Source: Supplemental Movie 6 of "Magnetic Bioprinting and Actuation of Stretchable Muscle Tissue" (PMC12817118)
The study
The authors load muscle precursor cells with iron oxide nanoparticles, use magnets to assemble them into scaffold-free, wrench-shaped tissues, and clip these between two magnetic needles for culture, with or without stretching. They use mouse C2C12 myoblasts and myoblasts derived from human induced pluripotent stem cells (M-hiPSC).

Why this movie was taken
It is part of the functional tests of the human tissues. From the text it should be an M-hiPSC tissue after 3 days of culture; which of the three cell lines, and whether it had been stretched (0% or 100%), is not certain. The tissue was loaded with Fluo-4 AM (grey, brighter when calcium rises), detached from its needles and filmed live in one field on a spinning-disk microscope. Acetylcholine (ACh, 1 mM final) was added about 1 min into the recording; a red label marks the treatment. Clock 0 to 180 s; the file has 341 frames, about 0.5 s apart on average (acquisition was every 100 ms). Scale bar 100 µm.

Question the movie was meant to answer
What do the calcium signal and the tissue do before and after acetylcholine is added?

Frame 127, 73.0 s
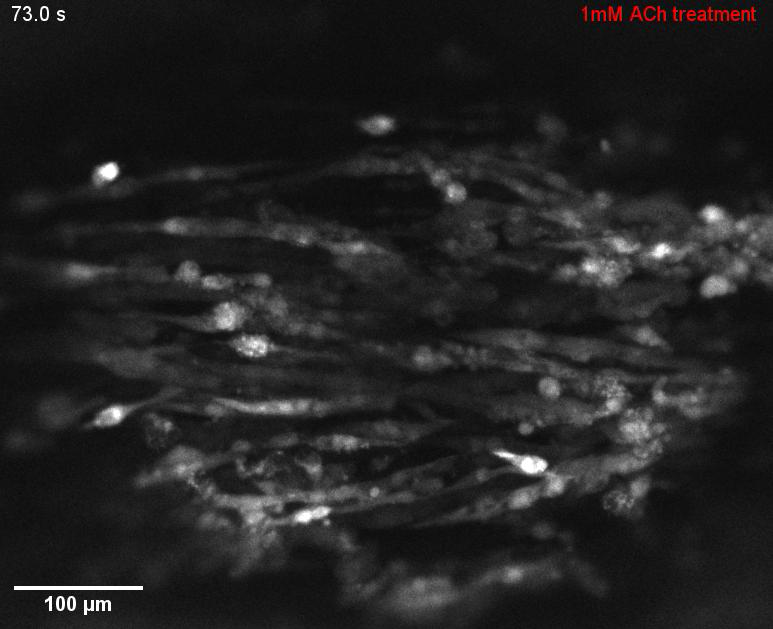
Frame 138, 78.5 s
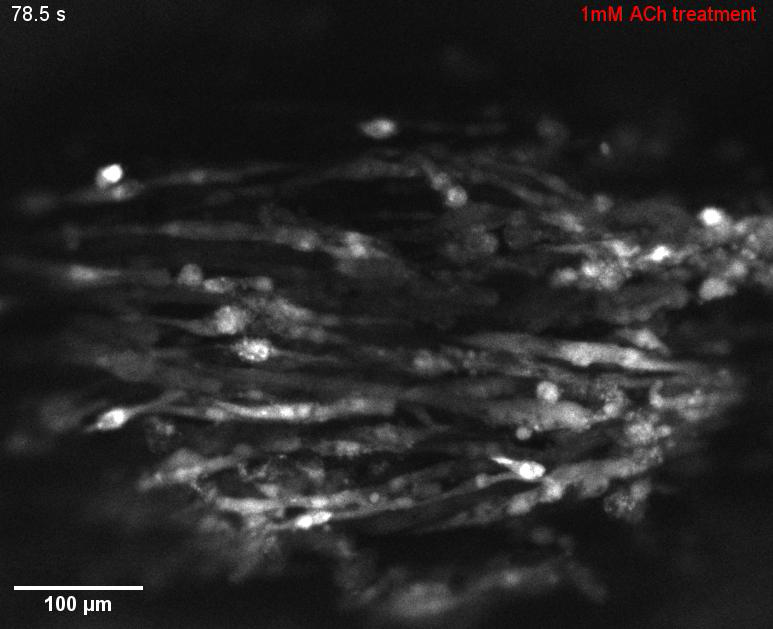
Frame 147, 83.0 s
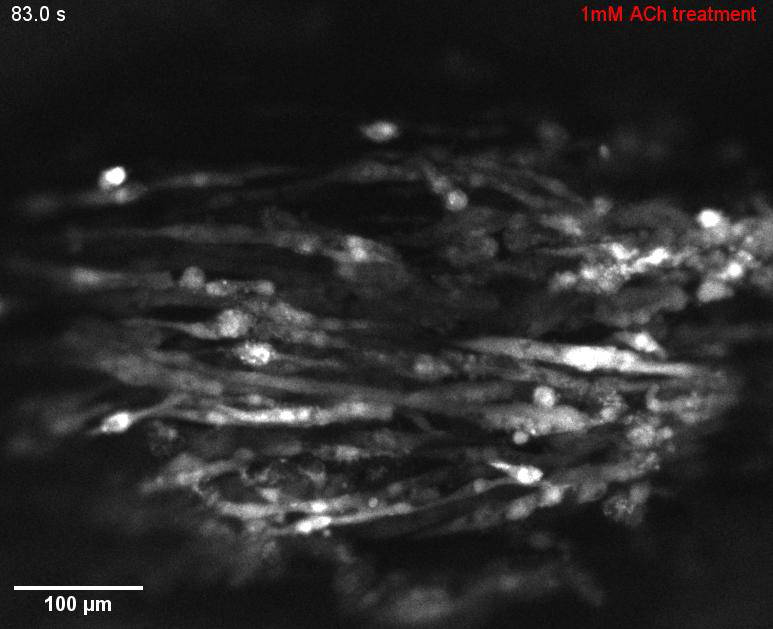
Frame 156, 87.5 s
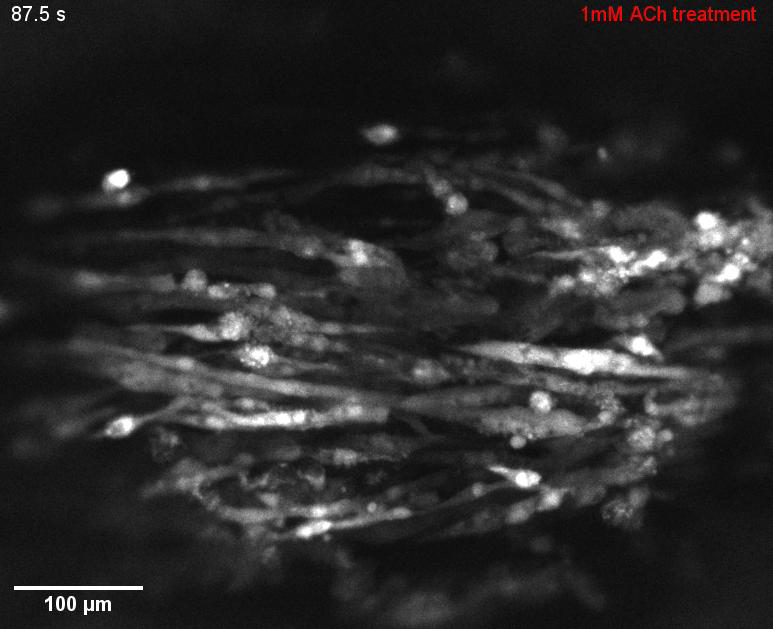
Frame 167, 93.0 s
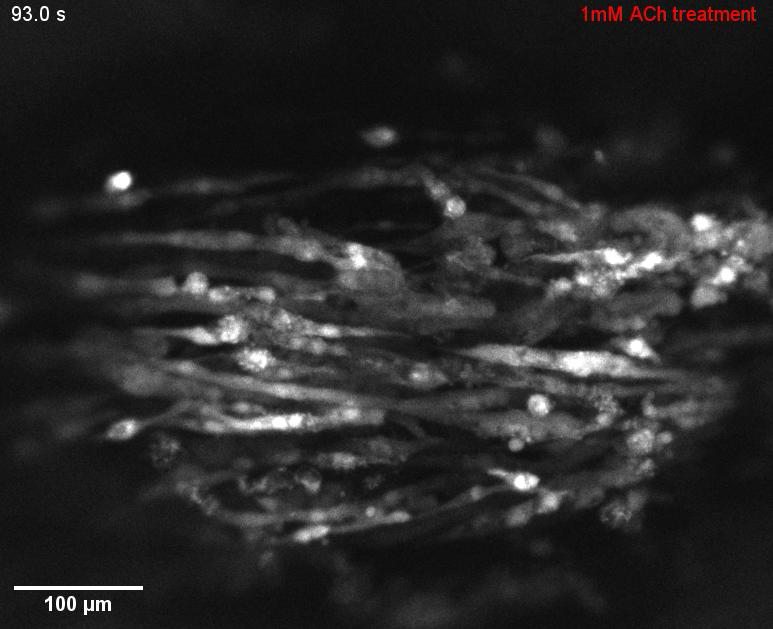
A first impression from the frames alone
The calcium rise crosses the bundle over about ten seconds or more, too slowly for electrical spread. Seen: lower-side and interior cells, including the thick-middled spindle, rise from about 74 s. Two broad upper-half cells rise only from about 95 s and the short upper-flank cell by about 104 s, when earlier responders are level or falling. Known: nicotinic receptors open in milliseconds and action potentials cross such distances far faster. Inference: the order reflects drug penetration, a graded difference in maturity or receptors, or a slow cell-to-cell signal (IP3, ATP, gap junctions). Late cells rise individually with steady neighbours between them, which favours drug access or cell differences over a continuous wave. A slow roll of the bundle through the plane may exaggerate the order.

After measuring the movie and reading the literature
Calcium rise sweeps slowly across human muscle bundle
In one small lab-grown human muscle bundle given acetylcholine, calcium rose first on one side and 10-20 seconds later in the upper centre, perhaps because the drug arrived slowly and unevenly, though the movie cannot prove that cause.

What cannot be said comes first. Nothing in these movies marks the drug, no blocker or inert dye was used, the recording skips 61.0-71.5 s when the drug goes in, and the pattern was found in one tissue and not clearly in the two other acetylcholine movies. The order is seen; its cause is not.

Muscle nicotinic receptors open in milliseconds, so a bundle bathed evenly in 1 mM acetylcholine should respond almost together. Here, 68 of 92 lower-half regions reach half their rise by 84 s, while 49 of 88 upper-half regions do so only at 90 s or later; 12 of 88 upper regions are early. Onset follows position across the bundle and not along it (rho -0.69 and 0.01 in about 51 sites spaced 40 µm apart). The named late cells reach half-rise at 93-100 s, after the spindle peaks at 83 s. Before the drug, 47 of 1,179 sites rise this much; after it, 867 of 1,422.

Two corrections to the first reader. Neighbours of late cells are not steady; the two measured rise with them. And the right end is early, so the last region is the upper centre.

Focus loss is severe and makes declines and amplitudes unreliable. It does not explain the order: how much a site brightens on refocusing does not predict its onset (rho 0.07), correcting for it leaves -0.69, and the order holds in the 57 sites that brighten over four-fold.

I favour uneven drug arrival, at 55%. Methods describe 60 µL added to a 240 µL well, no perfusion. Late sites rise more slowly (rho 0.65, or 0.43 with an onset independent of the peak), as a smearing front would. Assumed diffusion constants permit the delay. In Movie 7, 37 of 38 flank bins rise within 1.5 s. Against it: much of the upper flank, also open to the bath, is late; depth from the outline predicts nothing of the right sign; and row medians are stepped. Regional cell differences and a slow intercellular signal remain possible; astrocyte waves have similar speeds.

The paper pools intensity over a large area and counts fluctuations in five cells; Figures 6 and 8 show no onset map; Figure S33 was unavailable. The practical use is modest: if cells peak at different times, a pooled peak may understate each cell's response. Perfusing acetylcholine with an inert dye from alternate sides would decide it.

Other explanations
1. Focus or tissue drift makes the order: 10% as main cause; certain as a contributor to amplitude and decline. For: one upper-left cell falls to 0.16 of its start by 120 s; refocus changes sites by a median 1.8x. Against: refocus gain does not predict onset (rho 0.07), partial order -0.69, order holds at gains >4 (n=57); broad-cell outlines are already in plane while dim at frames 147-160 and dim again after refocus. The contrast/intensity test stays flat, but it barely detected the known refocus (0.271 to 0.249 while brightness rose 2.3x), so I do not count it. Refocus gain is measured 40-80 s after the rise, so it is an imperfect stand-in for focus then.
2. Cell differences in maturity or receptors, regional or cell by cell: 17%. For: 12 of 88 upper superpixels are early, stepped rows, gains from 1.4 to 6.6 side by side, residual SD 3.7 s. Against: a smooth surface explains 63% of the variance (sites overlap).
3. Slow cell-to-cell signal (IP3, ATP, gap junctions): 13%. For: 11-19 µm/s is in the range of astrocyte waves, 9-23 µm/s. Against: no launch site seen, later rises are slower, and bath ACh needs no relay. No blocker was used. A passive ATP signal would also smear, so smearing argues only against a regenerative wave.
4. Electrical spread sets the order: rejected (under 2%); 10-20 s over 200 µm is far too slow (established knowledge).
Remainder: mixtures.

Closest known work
PMC5640625 (opened, velocity passages): nearest for the pattern. Astrocyte calcium waves at 22.6 µm/s near and 9.3 µm/s far, the far part by passive diffusion of ATP. Same: speed range and delay set by a diffusing agonist. Different: astrocytes in culture, agonist released by cells, tested with blockers.
PMC5760720 (opened, ACh passages): nearest for the system. Human pluripotent-cell muscle bundles, GCaMP6, 10 mM ACh; traces and amplitudes by age; no onset order in the passages read.
PMC4337710 (opened, ACh passages): human myobundles, 100 mM ACh bolus, a trace blocked by tubocurarine; no onset order in the passages read.
PMC7712960 (opened by keyword): iPSC myotubes; nothing on drug delay or waves.
PMC9586480 (abstract only): plant calcium waves set by diffusion and bulk flow of amino acids; same principle.
PMC3990038 (abstract only): pannexin 1 in muscle, a lead for the ATP rival.
Left as new: only a per-site onset map after bath ACh in one scaffold-free human muscle bundle. Seven searches found none, but they cover titles and abstracts of open papers only.

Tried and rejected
- Outside-in entry in the image plane: distance from outline gave rho -0.02 (gain >1.3), -0.23 (>1.5), -0.47 (>2), the wrong sign.
- Propagation along single tubes: broad cell 2 rises at 92-95 s along about 80 µm with little order; spindle and mid-tube traces vary by 6-8 s and may join several cells, so no along-cell claim.
- Movie 5, first pass: many half-rises at the first post-jump frame, an artefact of the pre-ACh baseline. Second pass, 42 peaks, but 16 also before ACh and a slope interval reaching 0; not counted as a repeat.
- Sharpness as a focus test: failed its positive control; replaced by refocus gain.
- Late cells rising among steady neighbours: not supported.
- Post-refocus window: 49 of 664 sites exceed 1.5x, so a few percent of risers may be spontaneous or drift.
- Movie 7 interior: its jumps at frames 132, 144 and 148 change focus, so its later peak at 73.5 s is not a delay measurement.

